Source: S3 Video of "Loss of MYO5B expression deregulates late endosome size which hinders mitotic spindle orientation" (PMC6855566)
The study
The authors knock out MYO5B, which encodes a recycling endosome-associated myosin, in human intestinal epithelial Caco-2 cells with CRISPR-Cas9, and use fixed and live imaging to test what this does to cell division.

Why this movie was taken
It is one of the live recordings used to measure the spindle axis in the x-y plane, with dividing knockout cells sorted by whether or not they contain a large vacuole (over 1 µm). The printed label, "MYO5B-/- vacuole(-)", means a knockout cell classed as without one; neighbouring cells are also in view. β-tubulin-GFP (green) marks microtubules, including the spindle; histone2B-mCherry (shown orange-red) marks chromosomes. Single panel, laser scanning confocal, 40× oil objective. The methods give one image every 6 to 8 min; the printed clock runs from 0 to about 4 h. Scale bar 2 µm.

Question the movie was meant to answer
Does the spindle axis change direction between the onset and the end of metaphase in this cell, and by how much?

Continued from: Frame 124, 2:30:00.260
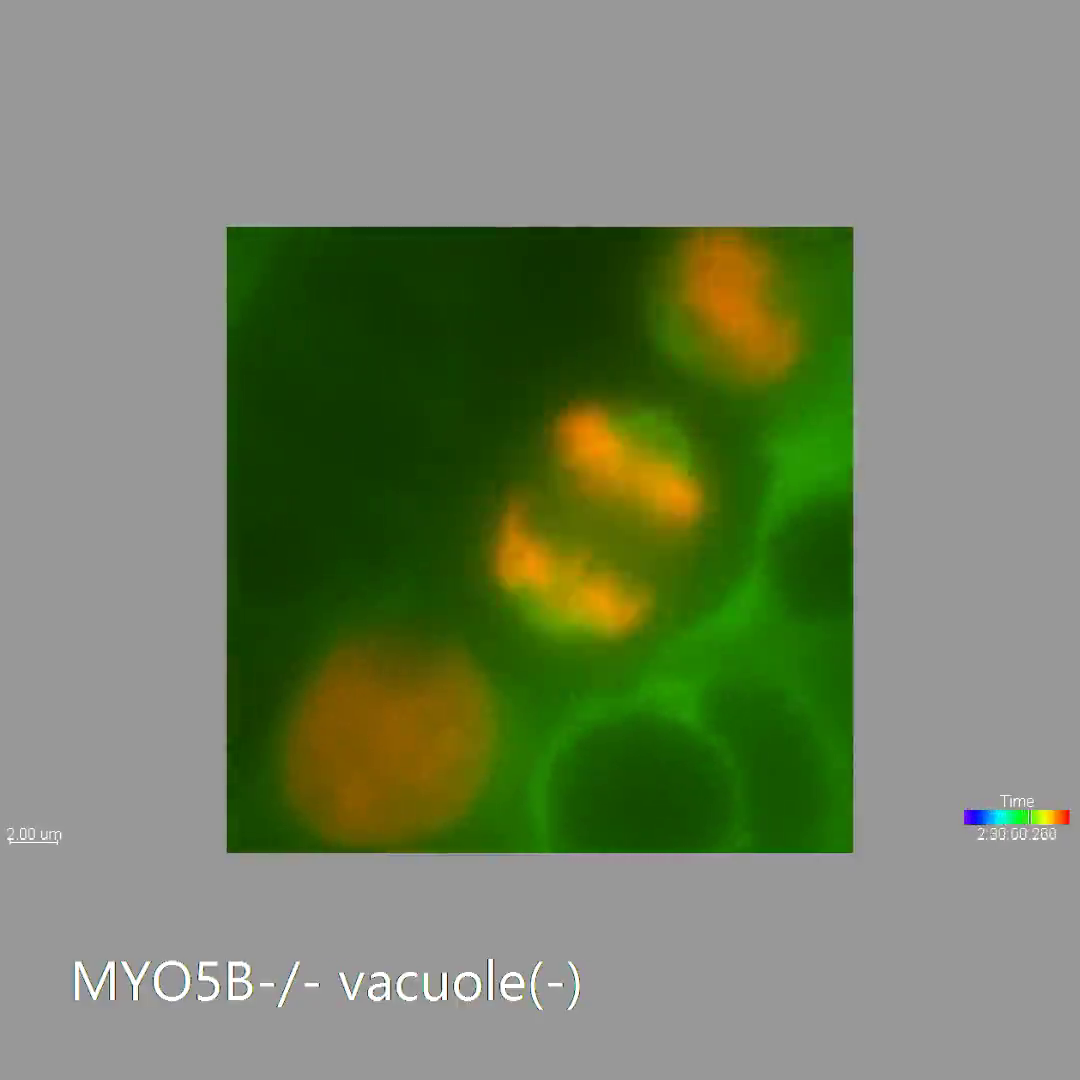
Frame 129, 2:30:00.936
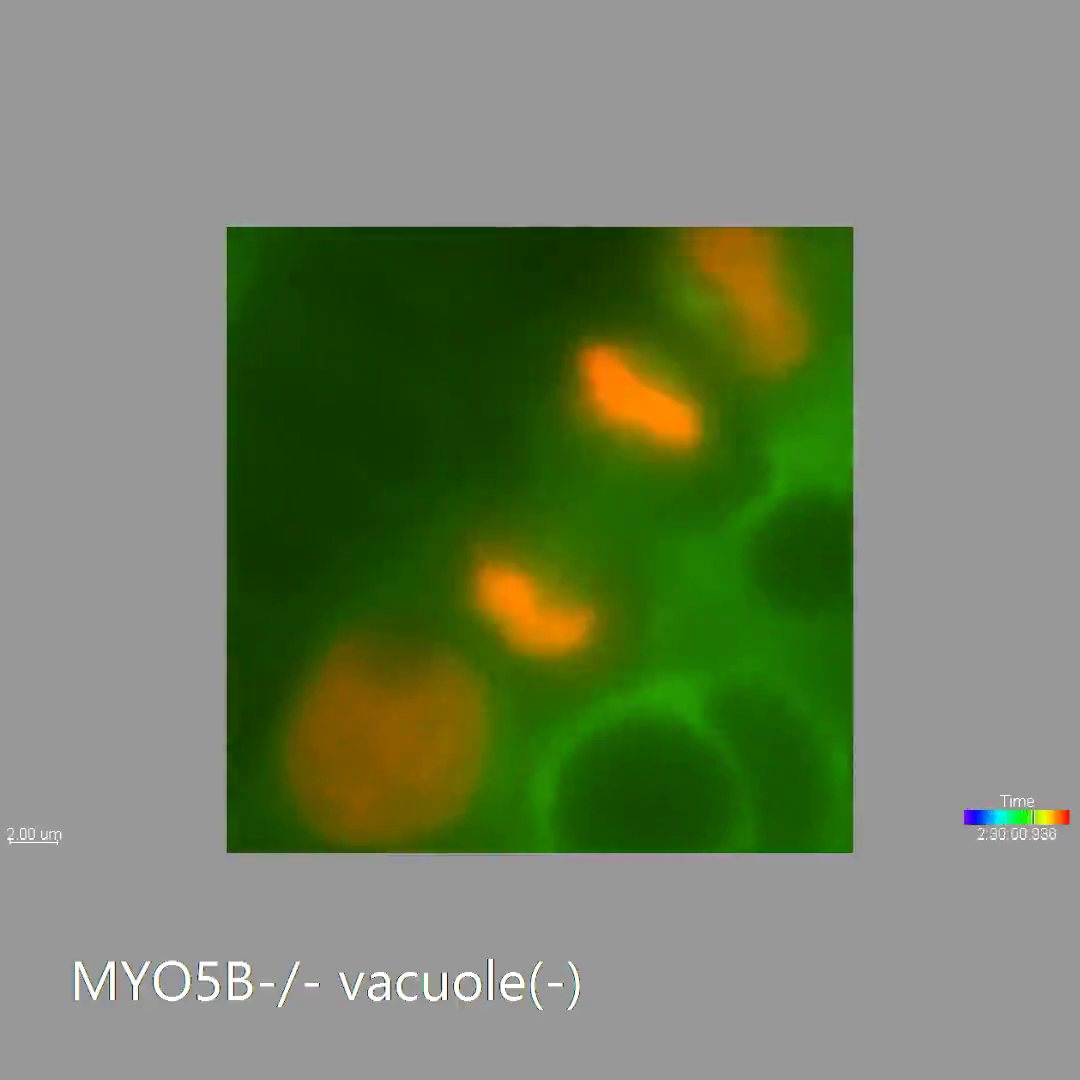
The central cell has progressed to late anaphase, perhaps early telophase, pulling its sister chromosome sets from about 5 to 10 µm apart, and its waist has begun to narrow. This distance cannot be covered in the 0.7 s implied by the printed clock; 2:36 is more likely, giving about 0.8 µm/min. One set moved outward by about 3 µm and the other by about 2 µm; spindle elongation probably did much of the work, with kinetochore-fibre shortening contributing. Their histone2B is brighter and the sets shorter, now about 6 µm long, as in normal late-anaphase compaction. The trailing arm has mostly been drawn in.

The polar β-tubulin caps have faded as diffuse tubulin fills the gap, consistent with half-spindle disassembly. The vacuolated neighbour's tubulin-rich cytoplasm now reaches almost 3 µm further in at the cell's equator than it did at 2:30, while the opposite side has moved in by only about 1 µm. This fits an ingressing cleavage furrow, more advanced on the neighbour's side, although the membrane is unlabelled and no midbody is visible.

The line joining the sets is within a few degrees of its earlier direction, so anaphase preserved the division axis. The mitotic neighbour's chromatin has shifted slightly away and dimmed, perhaps displaced by this elongation.

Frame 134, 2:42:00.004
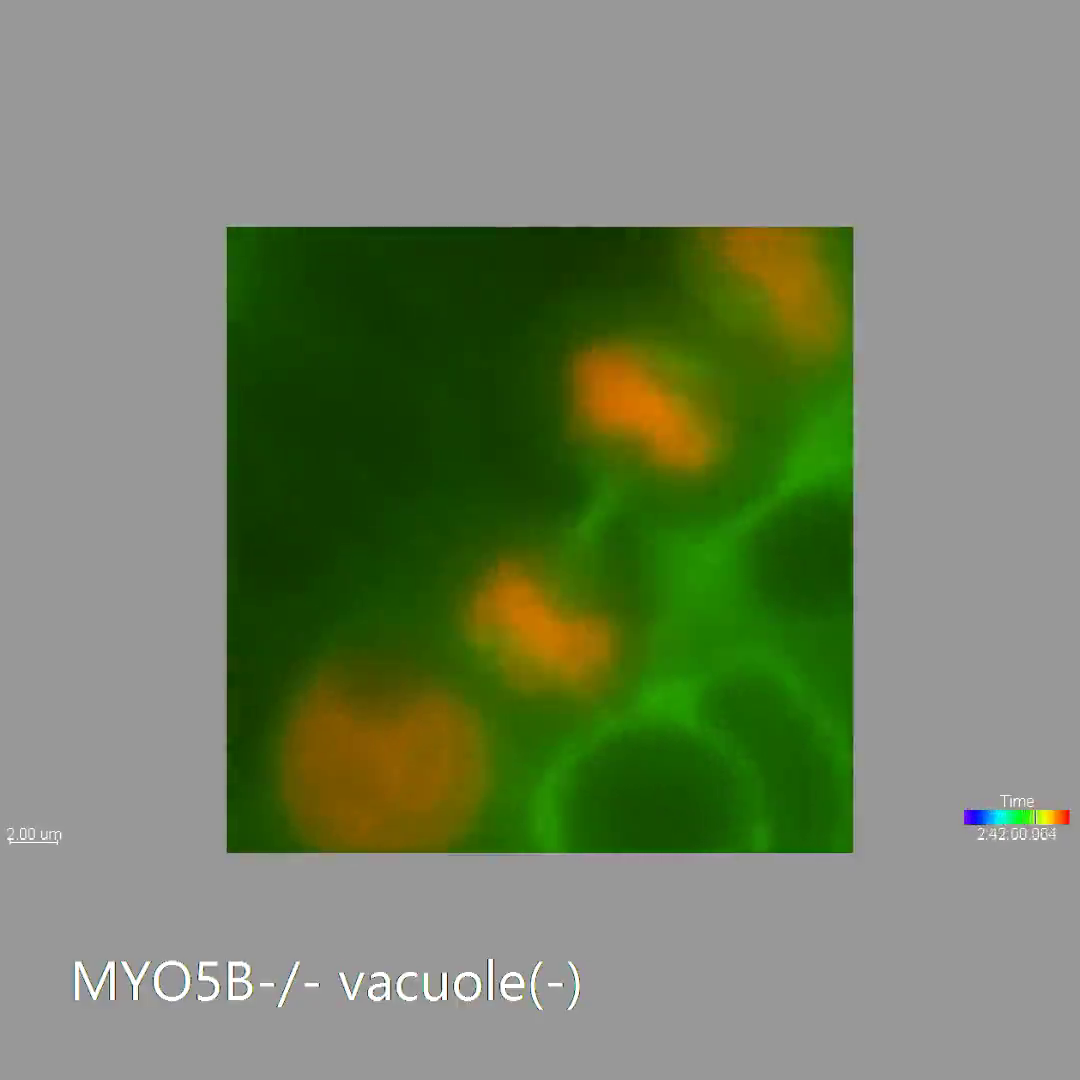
The central cell has entered telophase and is probably completing cytokinesis, its midzone microtubules gathered into a narrow bundle midway between the daughter chromosome sets. This bundle, about 2 to 3 µm long, replaces the diffuse tubulin seen there before. An ingressing actomyosin furrow would compress the midzone into such an intercellular bridge, and PRC1 and kinesin-6 usually crosslink its microtubules. The furrow membrane is unlabelled, so closure is inferred, and abscission is not shown.

The sets remain about 10 µm apart, so chromosome separation has essentially ended. Their histone2B has become dimmer and spread from about 2 to 3 µm thick, while the nearby interphase nucleus has not dimmed comparably; this favours chromatin decondensing as mitotic kinase activity falls, though focus may contribute. The line joining the sets stays within about 2° of its earlier direction, so the division axis persists into telophase.

The interphase nucleus beside one daughter has a more distinct notch facing that daughter. A round, tubulin-poor area, probably a vacuole in that interphase cell, has come into view in the notch and may be what indents the nucleus.

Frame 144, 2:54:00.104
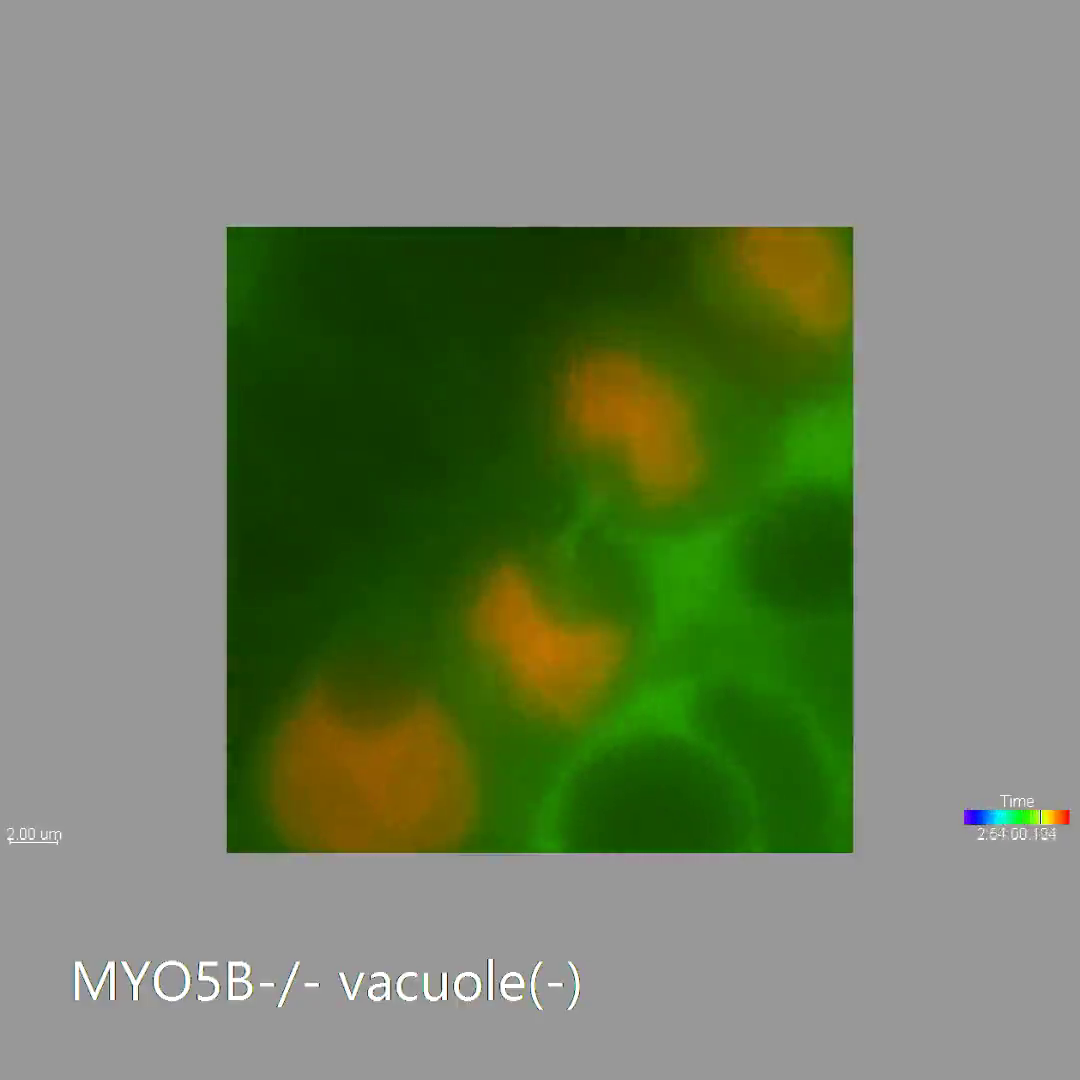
The two daughters are rebuilding nuclei while staying joined, so the central cell is in later telophase with abscission not yet shown. Their histone2B is dimmer and the sets have thickened to roughly 3 to 4 µm, continuing the decondensation that began by 2:42. Both sets have become kidney-shaped, mostly by 2:48, with their hollows facing the former midzone. Daughter nuclei in a wild-type Caco-2 cell from the same study also become deeply indented after division, so this need not reflect loss of myosin Vb. Reforming nuclei may be moulded by bridge microtubules, cytoplasm or a small compartment there; these markers cannot distinguish them.

The midzone bundle has thinned, dimmed and bent slightly, as expected when bridge microtubules are pruned, though it may also be leaving focus. The vacuolated neighbour's tubulin-rich cytoplasm now forms a clearer wedge pointing toward the bridge, supporting a furrow it has filled.

The sets remain about 10 µm apart and their joining line has turned only about 3°, within the uncertainty from their changing shapes, so the division axis persists.

The nearby interphase nucleus has a deeper notch, about 3.5 µm wide, and the round tubulin-poor compartment sits in it, so a pressing vacuole is more likely than a fold.

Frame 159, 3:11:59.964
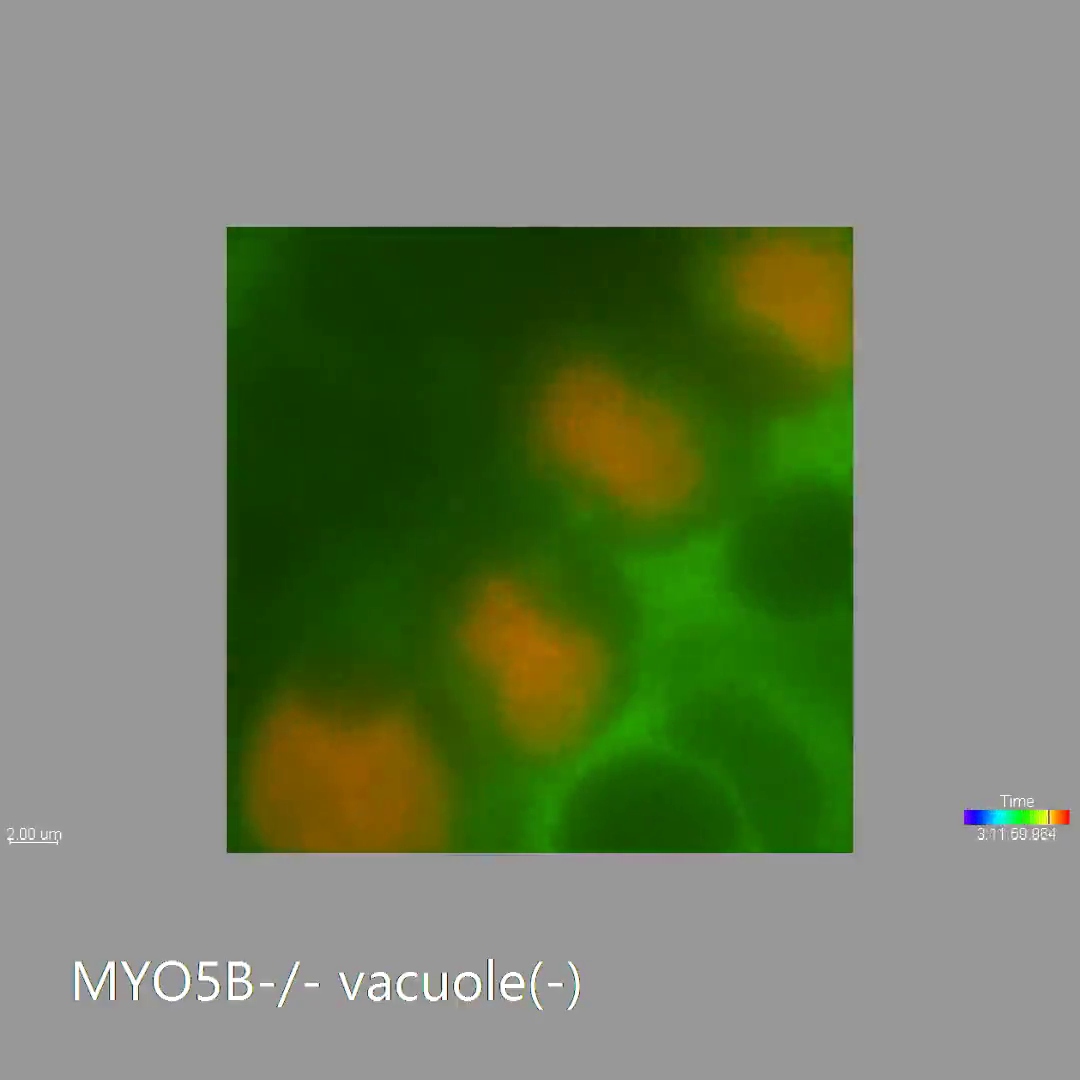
The two daughters are passing from telophase into early G1, rounding their nuclei as the microtubule bridge between them is lost. The midzone bundle has faded to a remnant by 3:00, and at 3:06 and 3:12 only a small, compact β-tubulin spot remains where it stood. This spot may be a midbody or its remnant, as bridge microtubules are normally pruned and severed around abscission. Part of the bridge could also have left this plane, and these markers do not show the membrane, so final separation is still unproven.

The reforming nuclei fill out at different times: the daughter farther from the notched interphase nucleus largely loses its hollow by 3:00, while its sister's becomes shallower but is still present at 3:12. Both become fuller ovals about 4 µm thick with diffuse histone2B, consistent with decondensation and nuclear import, with slight defocus possible. The filling suggests the hollows were a passing stage of nuclear assembly rather than the imprint of a stable vacuole.

The nuclei stay about 10 µm apart on an axis unchanged within error, so the daughters keep the placement set by the spindle.

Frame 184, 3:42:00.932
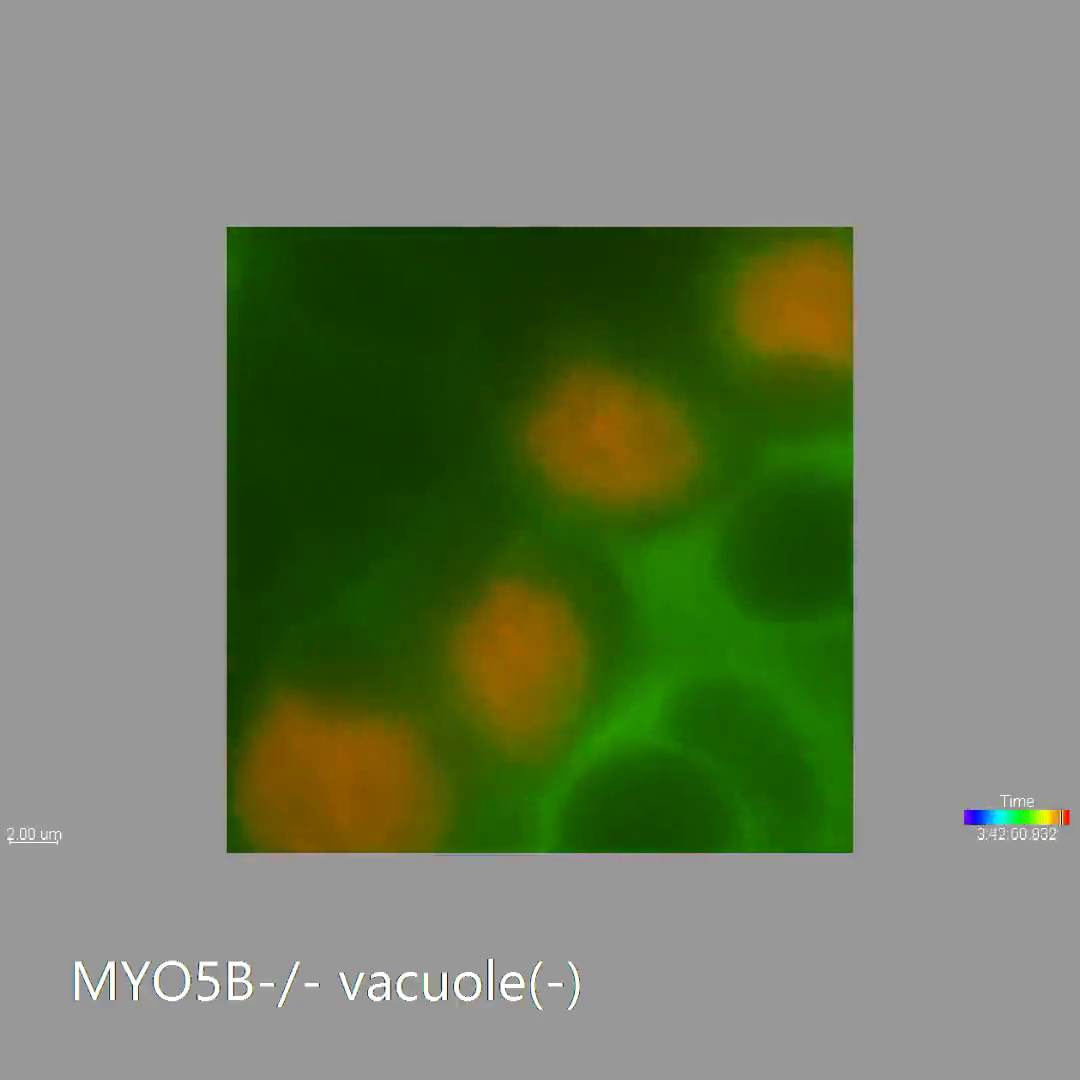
The two daughters continue into early G1, expanding and rounding their nuclei as chromatin decondenses and nuclear import probably restores their volume. Their short dimensions have grown from about 4 to 5 µm while their lengths stay between 6 and 7 µm, and their histone2B stays diffuse. The daughter beside the notched interphase nucleus lags: its outline was still indented at 3:18 and filled by about 3:24. Both nuclei also changed the direction of their long axes, but this is reshaping or turning of individual nuclei, not a change in division axis.

The nuclei stay about 10 µm apart on a nearly unchanged line. The last β-tubulin spot at the bridge site is gone by 3:18 and no bridge returns, which fits completed abscission without proving it. The spindle's modest metaphase turn, a net 15 to 20° in plane, was therefore followed by stable daughter placement; one cell cannot show what losing myosin Vb contributed.

The interphase nucleus has nearly lost its notch, yet the round tubulin-poor compartment, about 4 µm across, still lies beside it within that cell's cytoplasm. The nucleus has probably relaxed or turned, or the compartment presses less; it has not left. The neighbour's large vacuoles persist.

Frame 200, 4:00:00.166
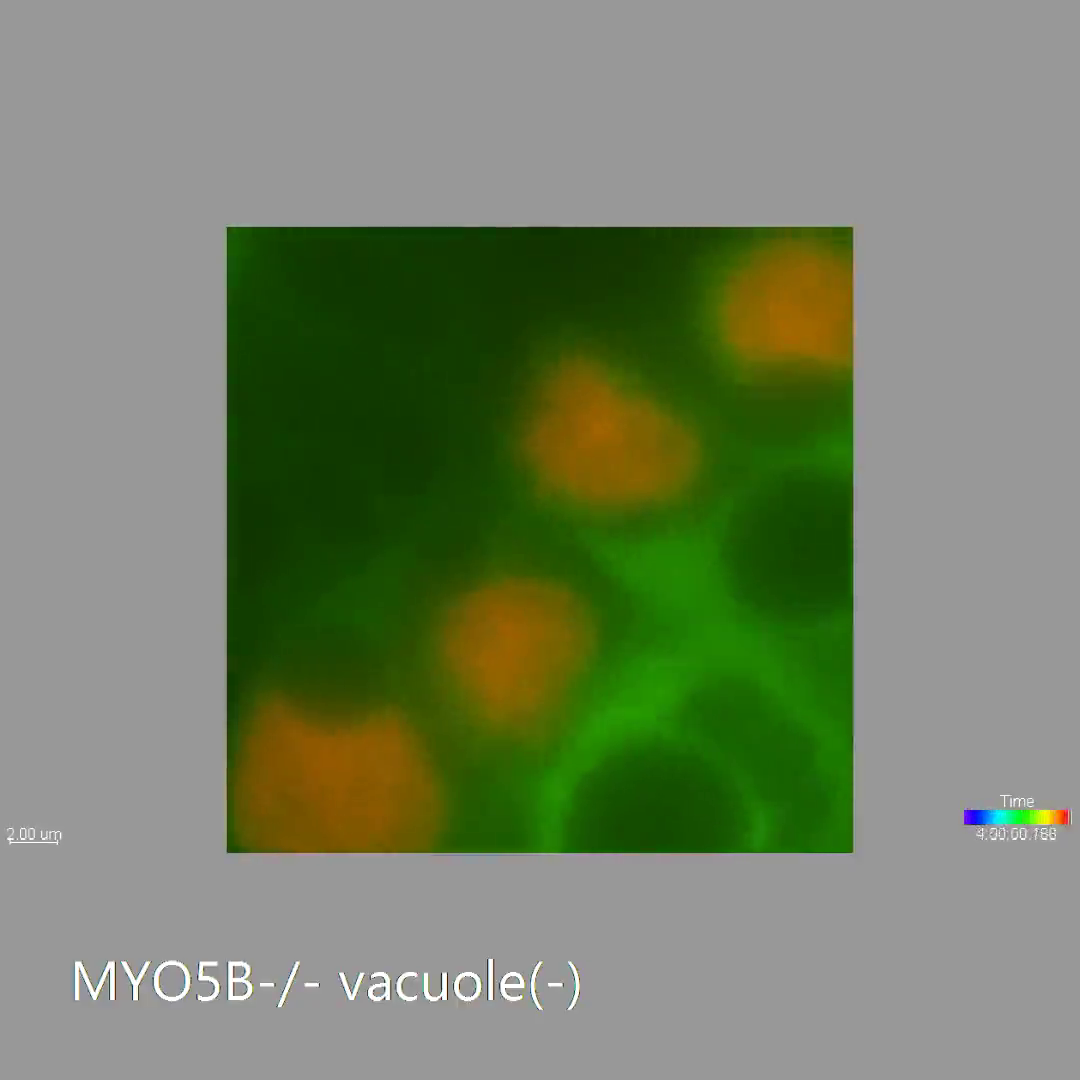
The two daughters remain in early G1, with their nuclei separate and still reshaping. The daughter beside the notched interphase nucleus has rounded from an oval to nearly equal width and length, about 6 µm, mostly by 3:48, so this may be turning or relaxation rather than growth. Its sister becomes pear-shaped by 4:00, flattening on the side facing away from the bridge site. Cytoskeletal forces or an unlabelled compartment could mould it, as could a slight change of plane.

The nuclei stay about 9.5 µm apart on a nearly unchanged line, with no tubulin bridge. The in-plane answer for this cell therefore stands: a modest net turn of about 15 to 20° by anaphase onset, then a stable axis. Tilt, and what losing myosin Vb contributed, remain unresolved.

The interphase nucleus has regained a smooth notch, about 4 µm wide, that fits the round tubulin-poor compartment beside it. The compartment has stayed in view, so the notch probably returns because a vacuole and the nucleus press together again, not because the vacuole came back. The vacuolated neighbour's compartment nearest the bridge site is now about 6 to 7 µm tall, roughly twice its height early in the recording. It has probably swollen or fused with others, though part of the change could be movement through the plane.

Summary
Microtubules turn one nucleus into two by building a spindle, and its axis sets where the daughters lie. In this knockout cell, all stages stayed recognisable. A faint tubulin focus, probably the centrosomes, appeared in a nuclear hollow by 1:00. It became two foci by 1:12, and chromosomes condensed by 1:18. By 1:24 the chromosomes ringed a tubulin-rich area, as in prometaphase, and by 1:30 most had formed a band between two half-spindles. A straighter plate stood from about 1:36. Anaphase began between 2:24 and 2:30, presumably once the checkpoint was satisfied. The chromosome sets were about 10 µm apart by about 2:36, when the waist was already narrowing, and a midzone bundle at 2:42 implied cytokinesis. The bundle shrank to a small tubulin spot by 3:06, lost from view by 3:18, though final membrane separation was never visible. Nuclei then rounded and decondensed to 4:00, keeping their placement. A neighbour also divided, while one vacuole-like compartment of the adjacent cell grew from about 3 to nearly 7 µm.

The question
Yes, modestly in plane. From 1:36 to 2:24 the plate made a net turn of about 14°. The main step was about 9° between 1:54 and 2:00; later steps of 4 to 7° went in opposite directions, so the spindle seemed to rock more than rotate steadily. Ending instead on the line joining the chromosome sets at 2:30 gives about 20°. That line turned another 5 to 7° by 2:54 and then changed little to 4:00. The same measure in one companion vacuole-containing knockout cell gave a swing of roughly 40 to 60°, depending on when metaphase is taken to begin. Tilt is unresolved, and one cell of each kind cannot show what losing myosin Vb or carrying a vacuole does.

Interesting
1. The edge neighbour may have had a long mitosis. Its chromatin compacted by 0:12, yet it probably entered anaphase only near 2:18, against about 72 minutes from condensation to anaphase in the central cell. This could mean checkpoint delay. Confidence is low, because it left the field. Wider-field timing in wild-type, knockout and rescued cells, with an Mps1 inhibitor, would test it.

2. The probable centrosomes lay in a nuclear hollow before visible condensation. They were still only about 2 µm apart at 1:12 to 1:18, while tubulin lobes were 5 to 6 µm apart at 1:24. Much pole separation may therefore come with or after envelope breakdown; in other human cells separation can occur in prophase or prometaphase [PMC7262599]. Confidence is moderate for the hollow, lower for timing. Centrin and lamin markers in 3D, with dynein or kinesin-5 inhibition, would test it.

3. The interphase nucleus lost and regained a notch, clear at 2:42, nearly gone by 3:42 and back by 4:00, while the tubulin-poor compartment beside it stayed in view. The notch may therefore reflect changing pressure or nuclear turning rather than a vacuole that comes and goes. The shape change is fairly certain, though focus contributes; the cause is a guess. Membrane and lamin markers imaged in 3D would help.

